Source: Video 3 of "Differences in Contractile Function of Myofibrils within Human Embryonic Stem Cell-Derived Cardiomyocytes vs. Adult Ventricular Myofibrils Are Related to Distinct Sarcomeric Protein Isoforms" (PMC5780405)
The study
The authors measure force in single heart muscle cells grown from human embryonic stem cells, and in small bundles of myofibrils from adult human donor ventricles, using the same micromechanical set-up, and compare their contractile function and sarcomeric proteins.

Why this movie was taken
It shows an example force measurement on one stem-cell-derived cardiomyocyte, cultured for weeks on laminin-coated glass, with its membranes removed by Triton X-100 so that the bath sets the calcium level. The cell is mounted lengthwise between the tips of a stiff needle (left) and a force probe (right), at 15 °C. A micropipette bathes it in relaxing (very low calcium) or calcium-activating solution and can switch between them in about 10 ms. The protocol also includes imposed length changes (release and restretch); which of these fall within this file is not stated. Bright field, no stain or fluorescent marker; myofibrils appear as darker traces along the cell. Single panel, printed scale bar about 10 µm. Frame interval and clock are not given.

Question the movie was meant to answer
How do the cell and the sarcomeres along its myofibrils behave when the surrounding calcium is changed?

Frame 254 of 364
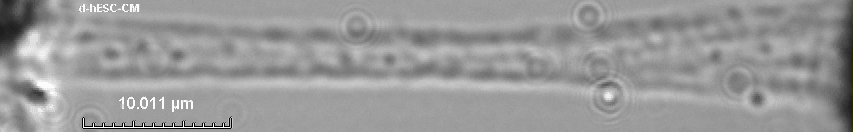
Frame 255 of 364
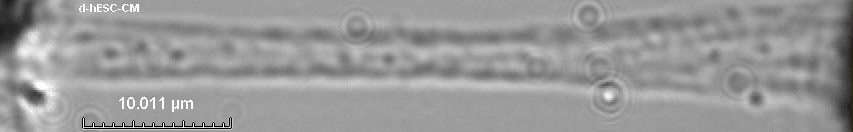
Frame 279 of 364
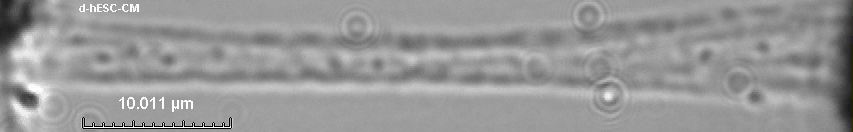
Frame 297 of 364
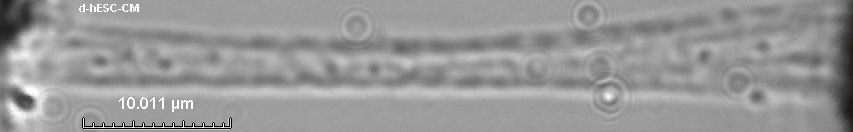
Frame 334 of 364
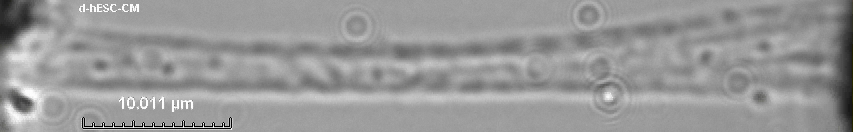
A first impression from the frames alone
Relaxation appears to start near the probe and finish near the needle, with mid-cell material overshooting on the way. Seen: at the frame 255 jolt the dark granule beside the probe moves inward, and it has not returned by about frame 279, although the needle end is already recoiling. In the slow phase the upper-myofibril segments nearest the probe lengthen while their neighbours still shorten. Mid-cell granules then swing toward the needle, seem on the contact sheets to pass their resting position slightly by about frame 297, and drift back toward the probe by about frame 322. The needle-side segments shorten back last. Inference: the probe end loses tension first, so regions that are still active pull material needleward until they relax too. This would be a travelling, asynchronous relaxation rather than uniform decay. Slow viscoelastic recoil of the needle attachment is the main alternative. The overshoot is close to the reading limit.

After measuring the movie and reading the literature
Heart cell relaxes unevenly, its middle overshooting slightly
In one mounted heart muscle cell, calcium removal made segments recover at different times, earliest beside the force probe and latest at the needle attachment, while the middle slid up to about a quarter of a micrometre past its resting place and crept back; the paper already describes sequential lengthening, and the cause of the overshoot is not settled.

When calcium is withdrawn from this demembranated heart cell, its parts recover at different times. The core segment nearest the probe lengthens by about a third of its total during the slow phase while the stretch beside it still shortens by a pixel. Half-recovery comes at frames 272-273 beside the probe, 276-281 in the adjoining upper strand, and 302 or later at the needle attachment. A synthetic movie with simultaneous relaxation and the same noise gives 273 everywhere, so the spread is not a tracking effect.

It is not a clean wave from probe to needle. The needle-side body (x=168-375) recovers at 274, ahead of parts of the probe-side strand, and the dark granule at the probe end is as slow as the needle end. The jolt at frame 255 moves both ends alike, so it does not mark the probe end going slack. In the other two specimens the start lies elsewhere: the middle of the adult bundle, spreading both ways, and, weakly, x=268-356 in the stained cell. Probe-first order is therefore seen in 1 of 3.

The overshoot is real in this cell. Around frame 297 core granules sit 3-4 px (0.20-0.27 µm) needleward of their final position, against ring motion of about 0.2-0.4 px. Subtracting the motion of the two ends leaves 3-5 px in the core but little in the upper strand, and relative to the pre-activation position only the core overshoots. A similar swing appears in Video 4 but not in Video 2.

What holds the core off-centre is the needle end zone, which stays short after the rest has recovered. Its reason is untested. Both ends creep throughout the activation plateau, and several body points return at nearly the probe end's pace, which favours yielding glued attachments. The surviving core overshoot, unmatched time constants at other points and continued shortening of x=100-168 speak for some residual pull. Force alongside position, repeated activations, and the cell turned end for end would separate them.

The paper states that sequential sarcomere lengthening starts the fast phase and points to these movies; Figure 1C plots the force of this cell, Figures 4 and 7 only pooled kinetics. A review describes the 'give' of a few weak sarcomeres. What remains is where it starts in one cell and a small overshoot of unsettled cause.

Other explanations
(1) Probe-first relaxation with a still-active needle end pulling material needleward (first reader). For: extremes are in that order (272 vs 302); overshoot survives end correction in the core; zone 100-168 keeps shortening to 297. Against: no monotone front (168-375 at 274 before 560-690 at 276-281); dark granule at the probe end is also late (half-time 315); probe-first in 0 of 2 other movies. Full travelling front about 10%; residual needle-end pull as the overshoot's cause about 30%.
(2) Solution reaching the probe end first. Against: both ends jog in one frame, about 10 ms exchange stated, Video 4 starts mid-specimen. Not excluded without pipette reversal. About 5%.
(3) Uniform sarcomere relaxation with viscoelastic ends only. Against: unequal half-times in body segments versus the simultaneous control, and overshoot left after end correction. About 5%.
(4) Tracking artefact from static rings (x about 355, 588, 600) or from shear between upper strand and core. Several window sizes agree and the kymograph shows the swing. Under 5% for the overshoot; higher for the upper 540-630 half-time, which spans a ring.

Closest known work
PMC5780405 (source, opened): same cell; reports sequential lengthening. Left as new: starting site, end zones recovering late, mid-body overshoot. PMC7932984 (opened around keywords), nearest outside paper: fast relaxation begins with a sudden 'give' of a few weaker sarcomeres, then inter-sarcomere dynamics (citing Stehle 2002, Poggesi 2005); same mechanism, in isolated myofibrils, no overshoot of the body mentioned in the passages read. PMC13574337 (opened around keywords): in intact iPSC-cardiomyocytes single sarcomeres overextend past rest, mostly late in contraction, while neighbours still contract; differs as single sarcomeres in beating cells on gels. Stehle 2002 itself was not reachable (a guessed id failed).

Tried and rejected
My earlier reading that the overshoot is simply the slow recoil of the ends: weakened by the end-motion correction. My earlier count that Video 2 shows no unequal recovery: replaced by a test against a simultaneous control. Fixed-template tracking with 14 px search saturated; replaced by renewed templates. Probe-edge thresholding as force: rows disagree and brightness changes at the switch. Video 4 individual sarcomere lengths: implausible alternation, periodic mis-registration; kymograph used instead. Conversion to seconds: the two slack manoeuvres are about 120 frames apart in Video 3 and about 400 in Videos 2 and 4, so its rate differs and may not be constant.

